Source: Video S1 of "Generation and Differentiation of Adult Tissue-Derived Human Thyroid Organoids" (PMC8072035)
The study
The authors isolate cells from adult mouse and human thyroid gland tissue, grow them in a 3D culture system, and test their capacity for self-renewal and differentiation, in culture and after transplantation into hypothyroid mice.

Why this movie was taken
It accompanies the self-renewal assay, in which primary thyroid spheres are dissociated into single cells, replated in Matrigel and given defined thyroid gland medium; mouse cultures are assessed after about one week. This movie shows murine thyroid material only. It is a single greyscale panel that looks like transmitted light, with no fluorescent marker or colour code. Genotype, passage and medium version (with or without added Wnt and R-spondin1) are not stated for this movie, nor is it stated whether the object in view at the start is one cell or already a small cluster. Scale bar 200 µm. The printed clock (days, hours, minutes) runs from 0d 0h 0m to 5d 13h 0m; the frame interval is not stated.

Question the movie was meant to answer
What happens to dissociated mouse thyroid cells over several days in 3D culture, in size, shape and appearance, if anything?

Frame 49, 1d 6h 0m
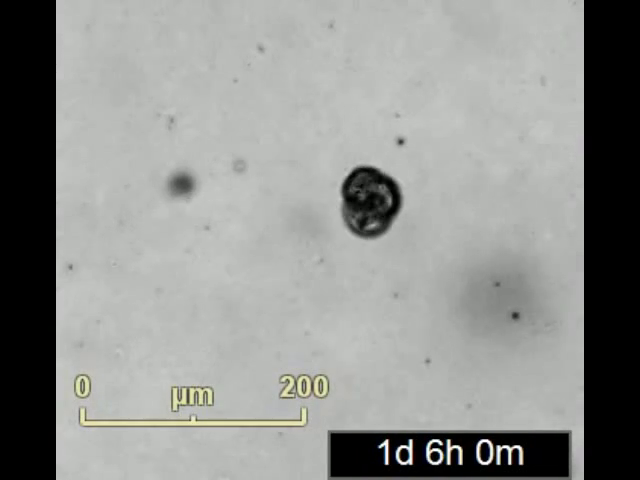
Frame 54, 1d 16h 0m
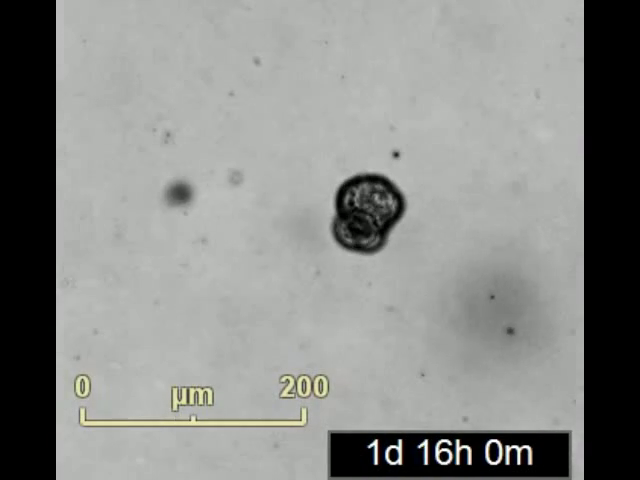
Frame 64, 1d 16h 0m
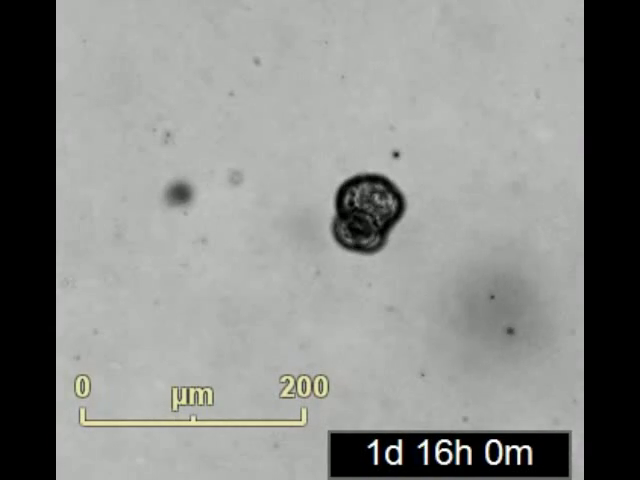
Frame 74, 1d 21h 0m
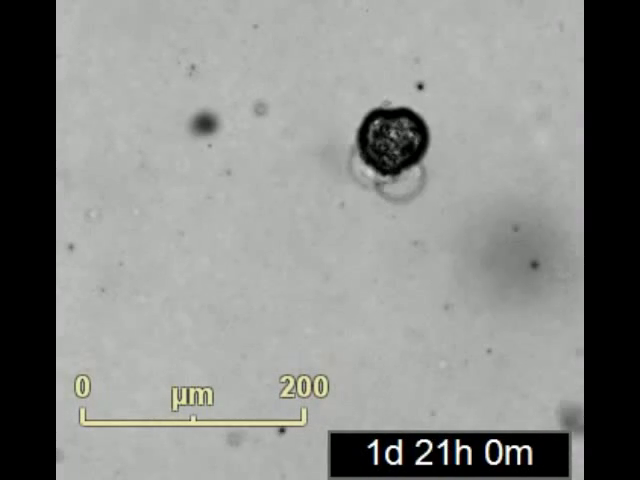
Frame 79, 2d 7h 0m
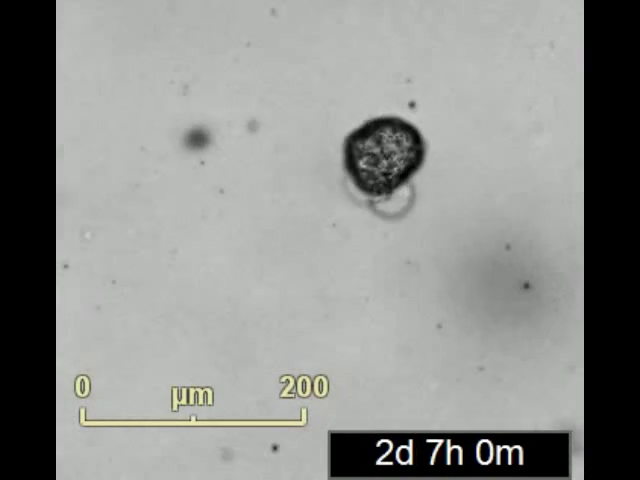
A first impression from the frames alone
Within 5 h the smaller lobe is lost and at least two clear, thin-walled bulges appear at its site. Seen: at 1d 16h the cluster has two dense lobes. At 1d 21h one dense rounded body remains, dense area is about 10% lower, and transparent bulges flank the lost lobe's site, the larger about 40-45 µm wide and reaching roughly 10 µm beyond the old lobe edge. This is the only loss of dense area in an otherwise steady gain. Focus alone is unlikely, because the bulges persist at 2d 7h when the out-of-focus neighbour is blurred differently. Inference: some lobe cells may have swollen and died, small cysts may have filled quickly, or the lobe may have been drawn into the body by rotation or contraction. The background predicts none of these.

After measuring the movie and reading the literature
Clear pockets replace a lobe on thyroid cluster
In one mouse thyroid cluster, a lobe disappeared between two snapshots 5 hours apart and clear, thin-rimmed pockets stood in its place; the larger pocket stayed nearly still in the surrounding gel for about 41 hours while the organoid grew back over it, which fits space or dead remnants left in the gel better than growing cysts.

The cause of this event cannot be tested here: there is no z-stack, dye, label or intermediate image, and it is one event in one organoid, at 1 of 17 steps.

What is seen: a two-lobed mouse thyroid cluster at 1d16h is one rounded dense body at 1d21h, flanked by two clear, thin-rimmed pockets where the smaller lobe projected. Dense area falls 10-11% at four thresholds; at a fifth it rises because rims are included. Specks are equally sharp before and after, so defocus is not the cause. Each of the 18 snapshots is simply held for about 12-13 frames.

The first reader offered cell death, rapid cysts, or a lobe drawn into the body. The available test is what the pocket does next. With the nearest speck as reference, the rim of the larger pocket stays within 3 px in all six snapshots from 1d21h to 3d14h, while the lower edge of the organoid advances 20 px and its dense area more than doubles. The gap closes from 21 to 7 um by 2d23h. A cyst on a growing organoid should grow or be carried outward, so living cysts are unlikely.

Some measurements go the other way. With farther markers the rim drifts 3-9 px, still less than the body's advance. The gap measure fails at 3d7h and reads 9.8 um at 3d14h. The left pocket could not be followed. The inside of the larger pocket is 3-6% darker and less even than gel, which fits a cell remnant at least as well as fluid. It also reaches 12.7 um past the old lobe edge.

I therefore favour space left by a withdrawn lobe only at about 50%, with dead or swollen remnants at about 32%. The stillness test cannot separate these two. A sphere estimate shows absorption is possible and cell loss not demonstrated.

The source paper uses the movie to illustrate growth; searched text, both supplements and the viewed figures do not report this event. One human still in Fig 2F shows a similar bulge, undiscussed. The nearest work describes sudden collapse and retraction in other organoids, and compaction and retraction in tumour spheroids. What is left is one pocket that outlasts the lobe and is overgrown.

Next: z-stacks every few minutes with membrane, matrix and dead-cell labels, counting how many organoids do this.

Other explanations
1. Swollen, burst or dead cells left as ghosts, about 32%. For: thin rim, slightly darker and uneven interior, rim beyond the old edge, sudden onset; a passive ghost held in gel would also stay put. Against: each pocket is about 40 um across, needing a very swollen cell or several cells; no dense remnant is evident inside; volume estimate does not require loss, nor exclude a modest one. The stillness test cannot separate this from empty space.

2. Living fluid-filled cysts, about 10%. For: clear, round, quick; similar bulge in a human still; some drift in the far-marker frame. Against: fitted circle size goes 28.6, 21.5, 21.8, 26.9, 28.8, 20.9 px, with no steady growth; the organoid edge advances over the rim instead of carrying it outward. A non-growing cyst partly hidden behind the body is not excluded.

3. Rotation or depth change, about 8%. For: single plane; the lobe could have turned behind the body. Against: the focal plane hardly changed and rims persist in 6 of 6 later snapshots; rotation alone does not create clear rims.

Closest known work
Nearest, PMC7903752 (passages read): pancreas and cholangiocarcinoma organoids inflate and suddenly collapse, migrate at about 10 um/h, rotate, and retract duct-like structures. Same: abrupt shrinkage in a growing matrix culture. Differs: other tissues, hollow monolayers. What is left: clear pockets persisting outside the organoid and being overgrown, in one thyroid organoid; not in the passages I read.

PMC13768457 (passages read): tumour spheroids in basement-membrane extract compact peripheral aggregates (9/9 that had them) and extend, retract and merge protrusions, with matrix landmarks tracked. Differs: invasive cancer line, no left-behind pocket in passages read.

PMC6514079 (passages read): chicken intestinal organoids migrate 10-20 um/h, rotate and fuse in Matrigel. Differs: no pocket in passages read.

PMC7612859 (passages read): gel mechanics, weakens a purely mechanical mould.

PMC9967305 (passages read): mouse thyroid organoids with follicle-like structures, no such event in passages read.

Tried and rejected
Focus change as sole cause: rejected, specks equally sharp. Splice or different field: rejected, three markers shift together within about 1.5 px at this step. Cell loss from the area fall: not shown, area fall is compatible with rounding up. Integrated darkness as mass: rejected, it rises 6010 to 7015 while area falls, then drops to 5529 during growth. Left rim as a second still marker: failed, covered early and later fits poor, so the stillness claim rests on 1 of 2 pockets. Absolute stillness: rejected, drift of 3-9 px appears with farther markers. Steady gap closure to the end: rejected, holds only to 2d23h.

